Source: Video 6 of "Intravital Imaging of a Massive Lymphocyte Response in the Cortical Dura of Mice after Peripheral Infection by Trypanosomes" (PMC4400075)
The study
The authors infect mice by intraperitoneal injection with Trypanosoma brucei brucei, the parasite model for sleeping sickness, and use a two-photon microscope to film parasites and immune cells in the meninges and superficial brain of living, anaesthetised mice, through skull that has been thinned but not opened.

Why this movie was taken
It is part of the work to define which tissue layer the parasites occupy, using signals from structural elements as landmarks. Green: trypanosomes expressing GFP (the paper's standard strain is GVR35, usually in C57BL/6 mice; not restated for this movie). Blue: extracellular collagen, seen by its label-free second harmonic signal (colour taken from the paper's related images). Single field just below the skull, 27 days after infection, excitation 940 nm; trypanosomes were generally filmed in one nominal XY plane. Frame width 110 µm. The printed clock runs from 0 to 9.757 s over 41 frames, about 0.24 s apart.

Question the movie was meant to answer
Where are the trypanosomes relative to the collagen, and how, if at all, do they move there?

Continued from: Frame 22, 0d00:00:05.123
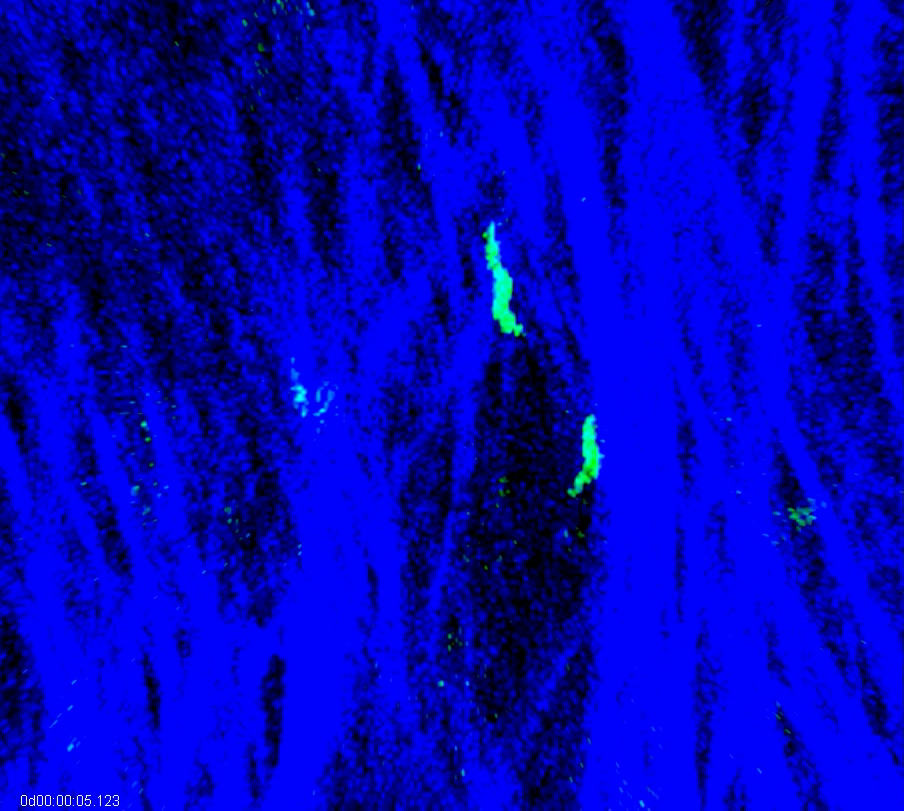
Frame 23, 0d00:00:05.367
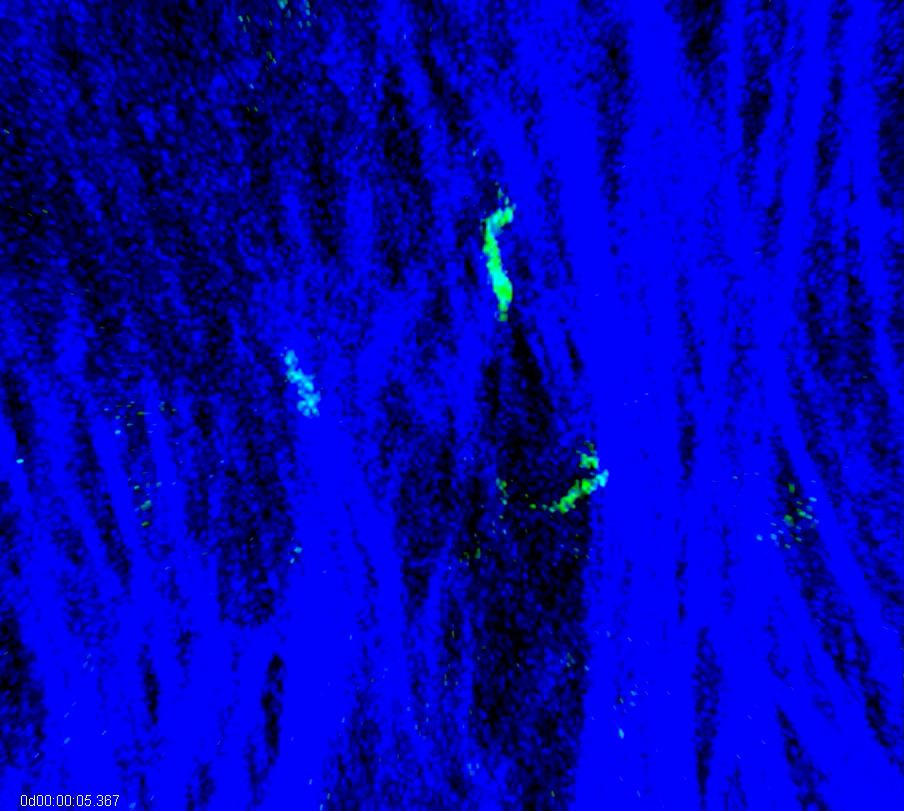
The parasite in the throat is advancing again, so the pause was brief. Its rear moves up about 2 µm in 0.24 s, its bright front as much and its faint tip 4 to 5 µm, and the centre of the cell shifts about 3.5 µm. That is roughly 8 µm/s at the rear and 14 µm/s at the centre, so it is recovering toward its earlier pace. Its leading end now bends sharply toward the flanking bundle while the rear straightens in line with the fibres. This could be a flagellar bend starting at the tip, or the tip deflecting off collagen where the passage narrows; the frames do not separate these.

The third trypanosome folds into a hook. Its upper end draws down about 3 to 4 µm, its elbow rests on the large bundle, and its lower arm swings out across the gap. The bundle edge therefore does not hold this cell parallel to it, and it may be pushing against the fibres. Its patchier GFP suggests part of it has tilted out of plane.

The fainter parasite reopens from two arms into one 8 µm segment at the same site. The collagen pattern returns to normal with it, so its missing middle may only have been out of view.

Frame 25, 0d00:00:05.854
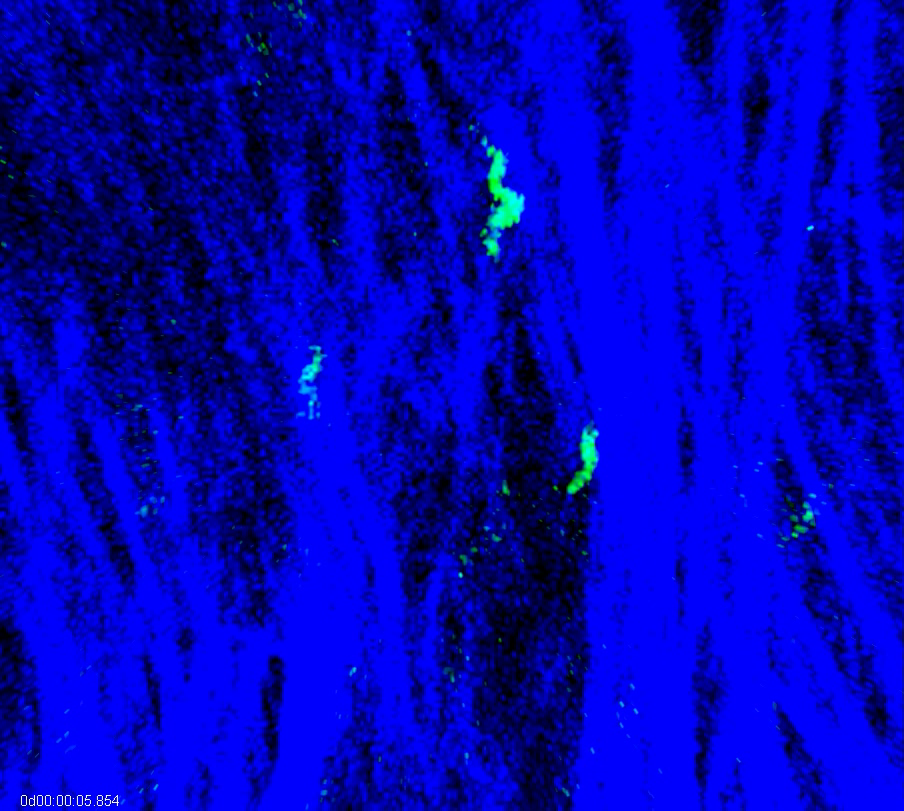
The trypanosome in the throat is swimming on and speeding up, so the narrowing has slowed it only briefly. Both its ends advance about 7 µm along the fibres in 0.49 s, roughly 15 µm/s overall, and the rear gains more in the second quarter second (about 5 µm) than in the first (2 to 3 µm). The bend that sat at its leading tip now lies mid-body as a sharp kink, yet stays within about 2 µm of the same place in the collagen while the cell moves past it. This fits a flagellar wave running from tip to base and gripping the surroundings with little slip, or a body threading around a fixed fibre; wave aliasing at this frame rate prevents a firm choice.

The third parasite unfolds its hook within 0.24 s and lies 8 to 9 µm long against the large bundle again, so its fold was transient. The fainter one passes through a V and slants the other way at the same site. Only one of the three clear parasites is making headway.

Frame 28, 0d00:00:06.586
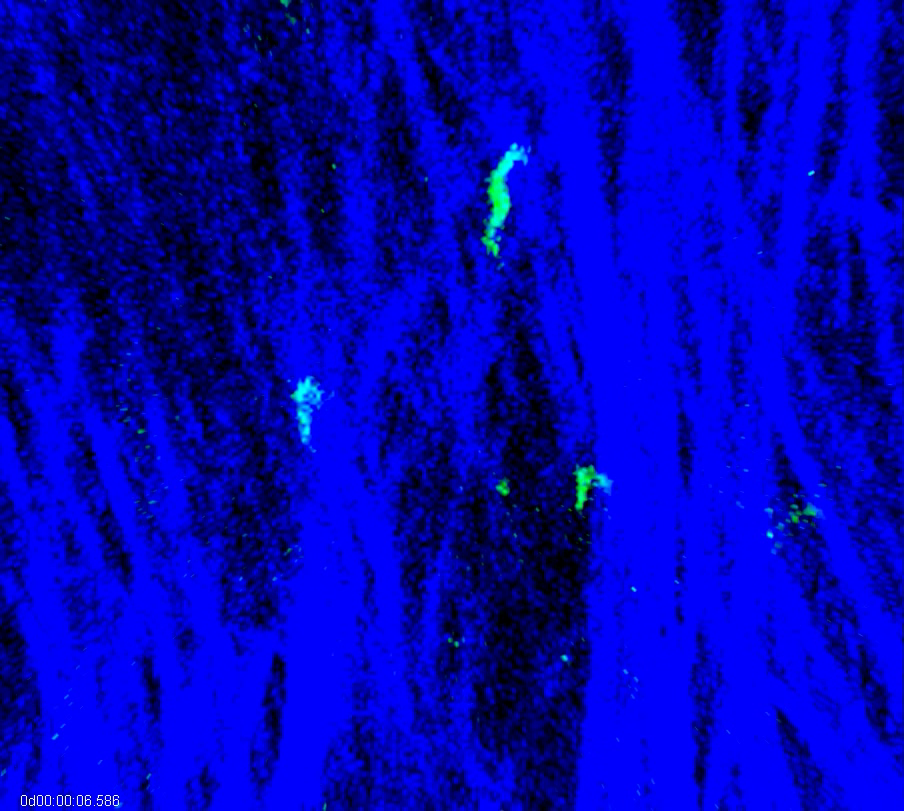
The leading trypanosome has stalled at the throat, although it keeps beating. Its rear stays within about 1 µm for 0.73 s, while its front pushes 2 to 3 µm further, stretching the body to about 16 µm, then draws back as its tip sweeps some 6 µm from one side to the other. Swimming is therefore intermittent, so my description of the narrowing as only a brief obstacle was too strong. The tip may be blocked, or the beat may have changed to one that turns the cell without propelling it. The body's kink shifts and then opens out, which weakens the idea of threading round one fixed fibre.

The third parasite reaches into the gap, then shortens to a hook with one arm overlapping the large bundle. It either presses against the collagen or lies just above or below it.

The fainter parasite breaks into two visible parts, then bunches about 4 µm back along its bundle. Slippage or tilting could explain that shift. Collagen holds still throughout.

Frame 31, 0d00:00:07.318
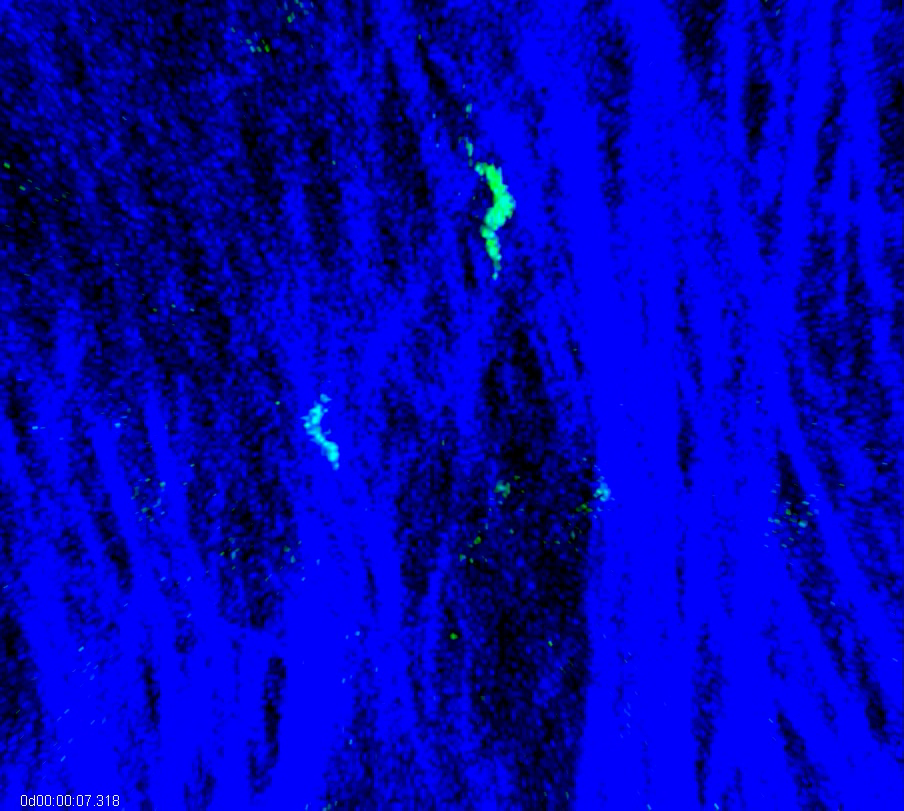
The trypanosome at the throat is still beating without advancing, but it has redirected its leading end. Its tip stays hooked toward one flanking bundle until about 6.8 s, then swings to the other side. By 7.3 s a thin, broken extension points into a dark slit between fibres, while the rear slips back about 2 to 3 µm. This looks like a cell reorienting its flagellar tip, perhaps probing for a passage, but a beat that turns the body without thrust would look the same. About 20 µm is now visible from end to end, if the faint extension belongs to it, which approaches full body length.

The third parasite loses most of its GFP within 0.24 s, leaving only specks at the large bundle's edge. It probably tilted or swam out of plane, since no body is seen leaving sideways.

The fainter parasite bends alternately one way and the other and shifts about 3 µm along its bundle, opposite to the first cell's earlier run. Collagen stays steady, so these movements belong to the individual cells.

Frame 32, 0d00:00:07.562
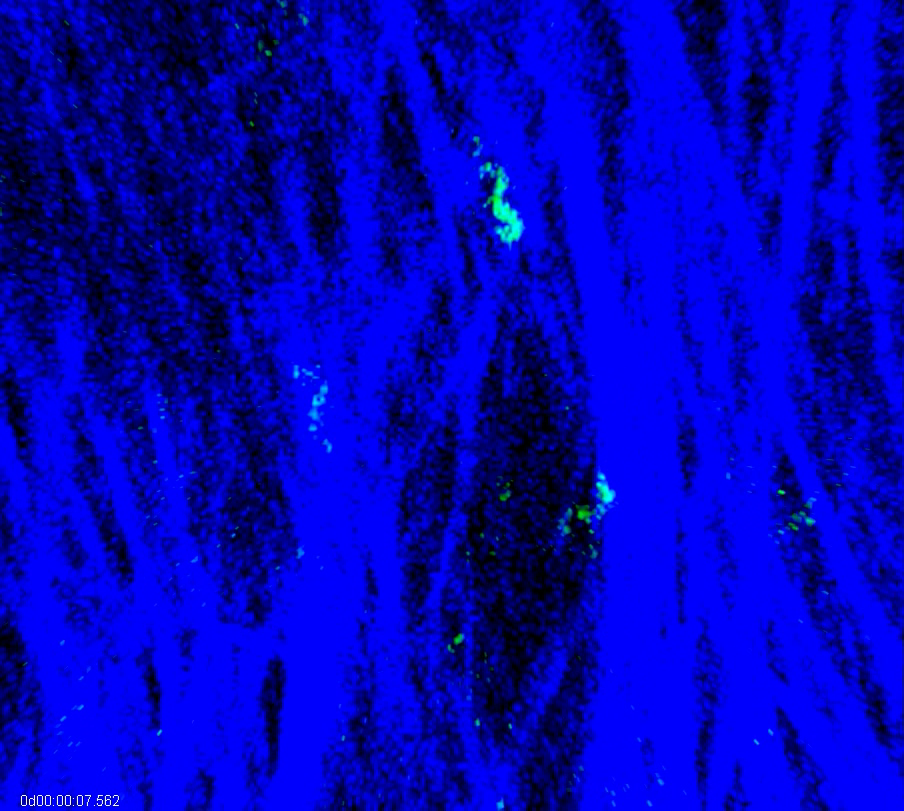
The trypanosome at the throat appears shorter without having advanced. Its visible span drops from about 20 to 13 µm in 0.24 s: the rear end is seen about 4 µm further forward and ends in a hook, while the thin leading extension falls back a similar distance to broken GFP specks. The mid-body hardly moves, so this is not travel. A flagellar bend could have curled the rear, but the collagen pattern changes across the field just as it did at 1.22 and 5.12 s, so a brief change of depth may have hidden both ends. The tip shows no sign of having entered the slit ahead.

The third parasite reappears at the large bundle's edge as a small hook with one arm reaching about 5 µm into the gap. Its return at the same site means that it had not swum away but lay slightly above or below the plane, and the depth change may have brought it into view.

The fainter parasite dims to a broken trail about 10 µm long, shifted 2 to 3 µm along its bundle. Its dimming is likewise unsafe to read as behaviour.

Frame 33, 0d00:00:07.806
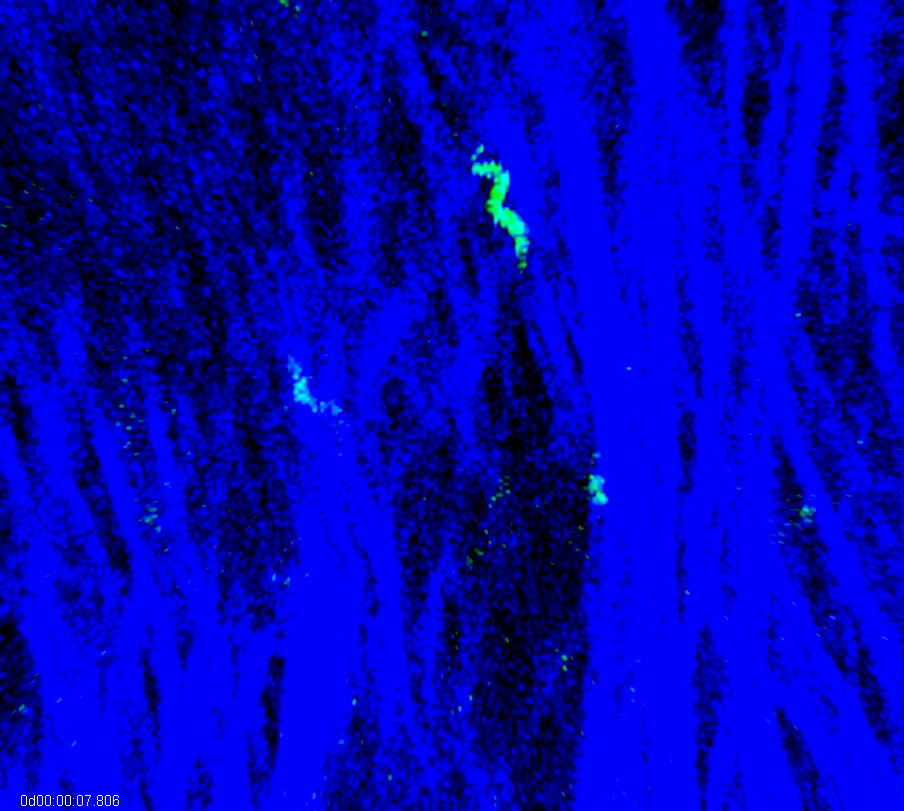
The trypanosome at the throat is again seen at its usual length and has still made no headway. Its rear end lies about 3 µm further back along the fibres than in the last frame, while the mid-body stays within about 1 µm and the visible span returns from 13 to 15 µm. The collagen regains its usual pattern at the same moment, so the rear either uncurled or simply came back into view; in both cases its apparent forward draw was not travel. The body now forms one continuous zigzag with its leading end bent sharply sideways. Several bends along one body fit a travelling flagellar wave that is currently yielding little thrust.

The fainter parasite regains its outline as an L, with one half along its bundle and the other swung across the fibres, its far end displaced about 5 µm. This altered bend is more trustworthy than the change in brightness, which the return to the usual depth could explain. The third shortens to a compact mass at the large bundle, its arm folded in or out of plane.

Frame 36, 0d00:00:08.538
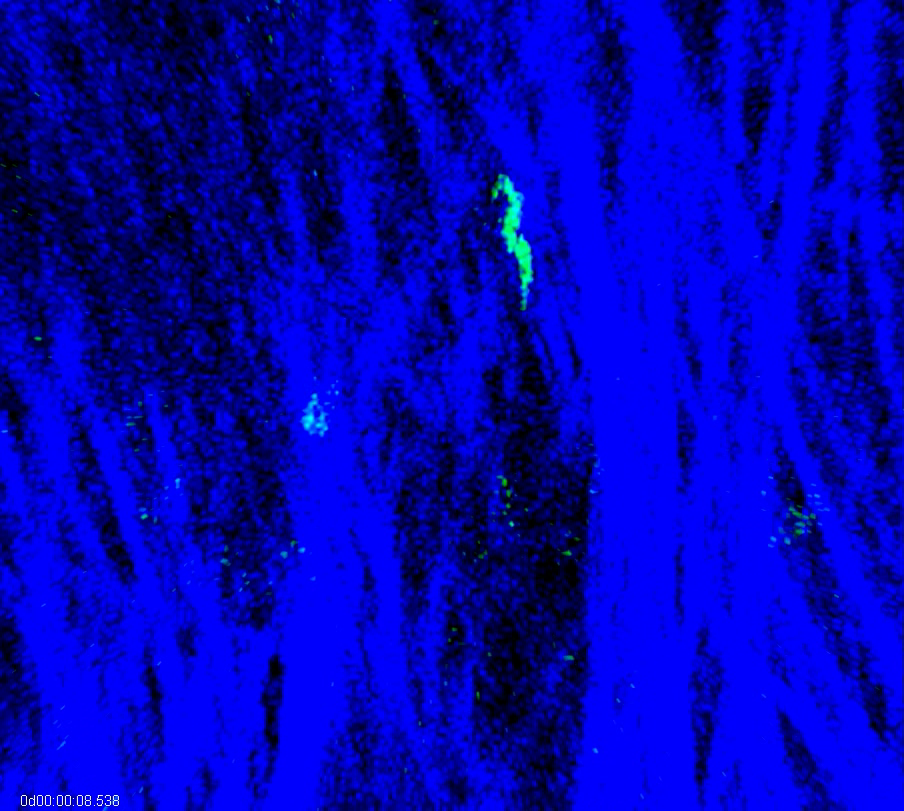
The trypanosome at the throat now backs out of it. Over the first half second both its ends retreat about 5 to 6 µm along the fibres, roughly 11 µm/s, its rear leading at first while its front fades and draws back. The retreat then stops, and its front regains about 2 µm by the last frame. Its zigzag opens into a nearly straight, gently wavy body still about 16 µm long, so this is real displacement, unlike the earlier posture changes. In collagen networks and narrow pillar arrays outside the host, about half of steadily swimming T. brucei go backwards, driven by flagellar waves that start at the base instead of the tip, which was proposed as an escape from traps (PMC3499580). Such a reversal would fit here, but elastic recoil or slippage would look similar, and the frames cannot show wave direction.

The fainter parasite straightens along its bundle, then bunches into a 4 to 5 µm ring-like patch, probably curled or end-on. The third swings a short arm across the bundle edge, then nearly disappears, probably out of plane. The bundle edges hold still, so these movements belong to individual cells.

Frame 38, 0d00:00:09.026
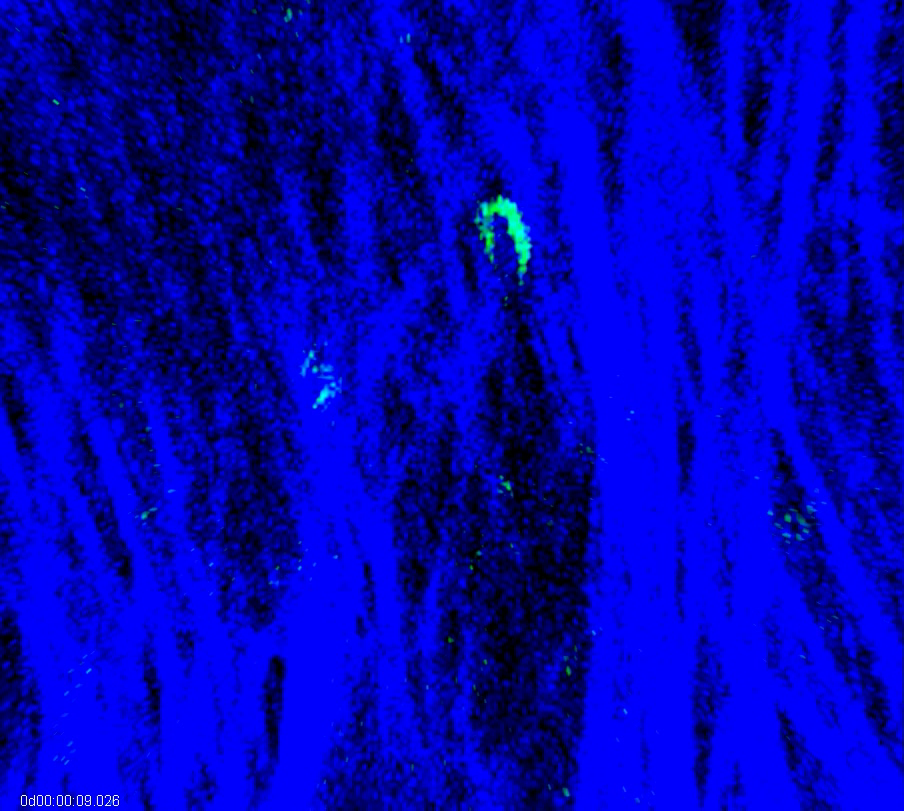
The trypanosome at the throat folds into a hairpin and turns its leading end back toward the gap it came from. At 8.78 s its front bends sideways, and by 9.03 s a tapering arm runs about 8 µm back alongside the rear half. The rear moves only about 3 µm forward while the fold's crest draws back a similar distance, so the backing-out has ended and this is mainly bending. Traced around the fold, nearly 20 µm of cell is visible, so the shorter outline is not lost length. The cell may be starting a U-turn away from the dead end, or this may be one deep flagellar bend that soon opens; nothing has yet travelled the new way.

The fainter parasite opens from its ring-like patch to about 10 µm along its bundle, then kinks into a broken 7 µm zigzag, its lower end drawing up about 3 µm. This supports a curled or end-on posture earlier. The third stays as specks at the large bundle's edge, still probably out of plane.

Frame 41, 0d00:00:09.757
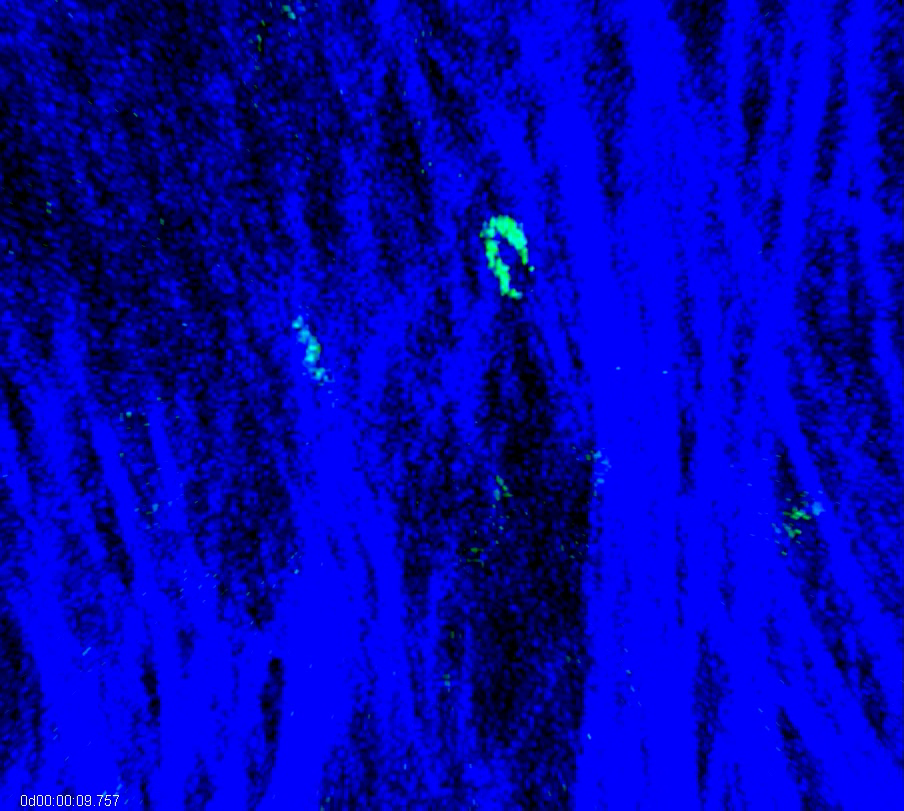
The trypanosome at the throat is turning round, its hairpin bend passing down the body toward the rear. After a quarter second with little change, its leading arm lengthens from about 8 to 10 µm as the arm on the rear side shortens from about 10 to 6 or 7 µm. The leading tip travels about 4 µm back toward the open gap in the last half second, roughly 8 µm/s, and the crest of the fold follows by about 3 µm while the rear end stays within about 1 µm. The cell is therefore not sliding round a fixed corner; the fold itself moves along it, as a flagellar bend running from tip to base could do, although tilting could also shorten the rear arm. The U-turn looks real but is incomplete, because the rear has yet to follow.

The fainter parasite stretches into an 11 µm zigzag, then straightens, drawing its lower end up about 3 µm. Its centre has moved about 8 µm along its bundle since 8.5 s, away from its lower end, so it too is now shifting its position. GFP weakly returns at the third parasite's site.

Over ten seconds, parasites among collagen bundles, probably in the dura, bend constantly, but only one makes a long run: it swims forward, stalls, backs up and turns, while the fainter one inches along its bundle. Such independent movement suggests active swimming in tissue spaces, though a slow-flow vessel is not excluded.

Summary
Trypanosomes live among the collagen bundles of this mouse's meninges, probably in the dura, and their flagella probably drive constant bending that only sometimes becomes travel. For the first 4 s, the parasite in the gap hooks, folds and stretches with little clear progress, its rear end staying in one place from 3.2 to 4.1 s. From about 4.2 s it swims along the gap at up to about 18 µm/s. It pauses near 5.1 s where the bundles converge, then advances again until about 5.9 s. Between 5.9 and 7.8 s it beats without gaining ground and redirects its tip. It backs out by about 5 µm after 7.8 s, then folds into a hairpin that passes down its body as it begins to turn (8.8 to 9.8 s). It ends about 20 µm from its start. A fainter parasite curls and straightens against its bundle, shuttling several micrometres along it, with about a 10 µm shift after 7.3 s. A third is clear at the large bundle's edge from 3.9 s, fades by 6.8 s, returns briefly near 7.6 s and is almost gone by 9 s, probably out of plane. The main bundles stay still, so the tissue is not carrying the parasites. Brief depth changes at 1.2, 5.1 and 7.6 s make brightness and length unreliable at those moments only.

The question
The movie answers partly. It shows clearly that parasites lie at the same optical level as dense collagen: one in a gap, one overlapping a bundle and one along a bundle edge (0, 2.4 and 4.9 s). It also shows active movement there. The gap parasite travels between 4.2 and 5.9 s, then stalls, reverses and folds (7.8 to 9.8 s), while its neighbours move independently, which argues against a shared current. The layer is less certain: closeness to the skull and thick bundles are dural features (PMC5595162), but there is no depth series or other landmark here. Without a vessel marker, the frames cannot exclude a slow-flow vessel or lymphatic around the gap parasite.

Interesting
First, the gap parasite reverses and folds after stalling where fibres converge (7.8 to 9.8 s). In collagen networks and narrow pillar arrays, T. brucei is known to swim backwards by reversing its flagellar wave, proposed as an escape from traps (PMC3499580). This may be the same behaviour inside a living host. The displacement is fairly certain, the mechanism a guess. Imaging above 100 frames per second through the thinned skull would show wave direction.

Second, parasites a few tens of micrometres apart differ: one runs while another stays within about 10 µm of its bundle. Local pore size or adhesion could limit thrust, or the cells could be in different states. The contrast is clear, but three cells are few. Fast volume imaging could relate many tracks to pore width, and a stumpy-form marker such as PAD1 could test cell state.

Third, weak GFP-channel patches beyond the large bundle and in the gap flicker throughout yet stay within about 1 µm, while every clear parasite keeps reshaping. This favours autofluorescent cells or phagocytes holding parasite debris over swimming parasites out of plane, but I am not sure. Uninfected controls, spectral imaging and a macrophage reporter would separate these.

